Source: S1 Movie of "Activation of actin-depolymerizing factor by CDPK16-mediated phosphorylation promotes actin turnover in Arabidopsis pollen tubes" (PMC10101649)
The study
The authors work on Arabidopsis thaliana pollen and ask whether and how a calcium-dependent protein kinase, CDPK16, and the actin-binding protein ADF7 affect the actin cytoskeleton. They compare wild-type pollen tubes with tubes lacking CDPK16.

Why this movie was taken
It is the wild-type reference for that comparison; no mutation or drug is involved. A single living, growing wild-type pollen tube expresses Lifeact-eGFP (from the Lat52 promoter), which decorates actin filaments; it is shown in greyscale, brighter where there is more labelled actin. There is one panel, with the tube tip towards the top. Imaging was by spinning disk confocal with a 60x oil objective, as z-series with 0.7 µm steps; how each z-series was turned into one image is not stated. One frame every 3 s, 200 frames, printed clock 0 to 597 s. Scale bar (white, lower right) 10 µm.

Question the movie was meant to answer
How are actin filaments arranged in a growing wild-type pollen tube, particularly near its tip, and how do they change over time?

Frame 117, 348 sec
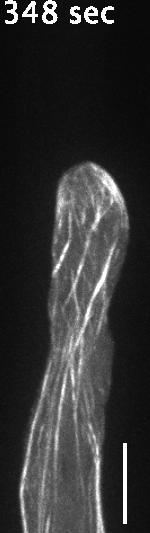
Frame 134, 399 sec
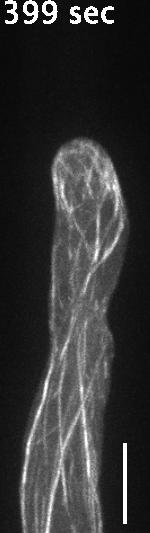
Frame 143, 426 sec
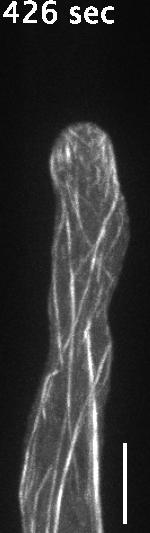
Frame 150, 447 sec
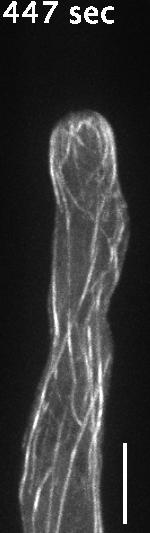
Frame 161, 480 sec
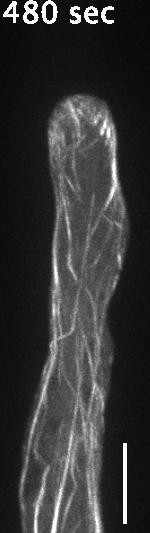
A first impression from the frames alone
Bent actin strands return repeatedly to the same wall-fixed point at the peak of the old bulge. Seen: the corner of a bent strand lies at nearly the same place on the stationary bulge at 324 s, 375 s (zigzag), 408 s and about 426 s. A curved strand passes there again at 597 s. Between visits the bulge is almost filament-poor. The notes treat these as separate short-lived strands and not as returns to one site. Inference: the bulge peak may hold a persistent cortical attachment or nucleation site, such as a membrane formin, a membrane-actin linker or an organelle contact. Strands would be captured there, pulled into a corner and then released or cut. The plainer alternative is geometric: any filament pushed outward is stopped at the most convex point of the wall.

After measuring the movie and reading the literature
Actin strands bend near an old wall bulge
In one growing wild-type pollen tube, several separate actin strands bend or end within about one and a half micrometres of each other near the outermost point of an old wall bulge, but bends are at least as common elsewhere on the same wall, so nothing here requires a special attachment site.

A wild-type Arabidopsis pollen tube leaves a bulge on its right wall as it grows. The first reader saw bent actin strands return to one wall-fixed point at its peak and suggested a lasting attachment or nucleation site.

The decisive checks came out against one special site. Counting separate events, an automatic corner finder puts 5 of 19 on the peak, but 7 of 19 in an equal window above it, towards the neck. Actin near the wall is no more frequent at the peak than elsewhere. Whether strands touch the membrane in depth, and whether a linker is present, cannot be tested.

Bends near the peak are nevertheless real. In eight episodes between 324 and 597 s a strand bends or ends there, within 1.6 µm along the wall, read by eye and not blind. Within the bulge alone, 5 of 9 events lie at the peak against 1.7 expected (p=0.016, uncorrected); including the wall above, p=0.11. The episodes are mixed: folds, tips arriving from above in three of eight, and one bundle end staying about half a minute. The last bend lies about 1 µm inside the wall. Arriving tips speak against nucleation at the peak.

The simplest reading is that ordinary strands bend where the wall limits them, and that striking examples were chosen. The place with most room outside a straight strand has median row 348-349 for every range tried, near the mean bend at 346, but this mostly restates the wall shape. Models in which a strand stops at first touch spread too widely. Across both walls, preference for convex wall is weak in wild type and absent in cdpk16-1, though the detector missed a clear mutant bend. Geometry is therefore favoured, not shown.

In the cdpk16-1 movie, the one other testable movie, a bend recurs on a convex wall but over 3 µm. A strand end also stays about 40 s, some 2.5-4 µm from the outermost wall. Temporary attachment may thus occur without a bulge site.

The paper shows this tube in Fig 1A and analyses only its apex; Figs 5 and 7 add nothing on bulges. The nearest paper, on actin-membrane contacts in tobacco pollen tubes, already shows filaments ending at small membrane domains; wall-held formins and severing of bent actin are also known. What remains is a description from one bulge in one tube. I put ordinary strand behaviour with selection at about 70%, a dedicated anchor at 5-8%.

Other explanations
1. Chance plus reader selection alone, ~15%. For: uniform occupancy; 5 of 19 events at the peak on the whole wall, p=0.11, and a denser window elsewhere. Against: 5 of 9 within the bulge, p=0.016, uncorrected.
2. Persistent cortical attachment at the bulge (formin, class VIII myosin/PIP5K2 contact, other linker), ~8%. For: in 1 of 8 episodes a bundle end stays near the peak for frames 140-151 (33 s); the S2 strand end stays ~40 s; passive first-touch models under-predict clustering. Against: positions differ by up to 1.6 µm along the wall and ~1 µm inward; no enrichment at the peak; the S2 attachment is off the outermost wall. Temporary end attachment anywhere on the cortex is more plausible than a bulge site.
3. Nucleation at the peak, ~2%. For: nothing direct. Against: 3 of 8 episodes are tips arriving; no spot seen growing inward at 3 s sampling.
4. Display of a z-series as one image makes strands at other depths look as if they touch the edge, ~5% as the main cause. For: frames 197-200 lie well inside the outline. Against: frames 109 and 136 reach the outline with a visible corner or tip. Not testable here.

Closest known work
PMC13680279 (opened; nearest): ATM2 and PIP5K2 at actin-plasma membrane contacts in tobacco pollen tubes; membrane-near filaments end at PIP5K2 nanodomains <1 µm. Same: strands ending at local membrane sites. Differs: subapical, labelled proteins, no wall bulge or repeated use of one site in the passages read.
PMC9232206 (opened): wall-interacting pollen formins AtFH3 and AtFH5; AtFH3 extracellular domain 12% mobile. Same: a candidate fixed anchor. Differs: no strand capture at a bulge in the passages read.
PMC10111394 (opened): review; bent actin is severed more efficiently by cofilin, myosin can buckle it. Same: bent strands, followed by pieces in S1 frames 126-130. Differs: no plant wall shape in the passages read.
PMC6258422 (abstract only): class I formins at pollen tube tips. PMC4446331 (abstract only): geometry controls actin organization.
Left as new: only the description of bends near one old shank bulge in one tube; searches found no paper on it.

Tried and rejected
Wall drift (1-3 px, too small). Wall-following kymograph and occupancy: no favoured site at the peak, while visible events at frames 126, 136-137 and 184-188 are recovered. First-touch and ray models: too broad. Pooled convexity: weak in S1, absent in S2; but the detector missed the hand-visible S2 left-wall bend, so the S2 null is weak. Frame-level corner enrichment replaced by event counts, which weakened it. The detector also merges or misses some hand-read episodes (it gave 104, 109, 126, 143-145 and 165-166 at ridge >=0.18, and not 121, 136, 154, 184 or 200), so the two lists support each other only at 109, 126 and 143-145.

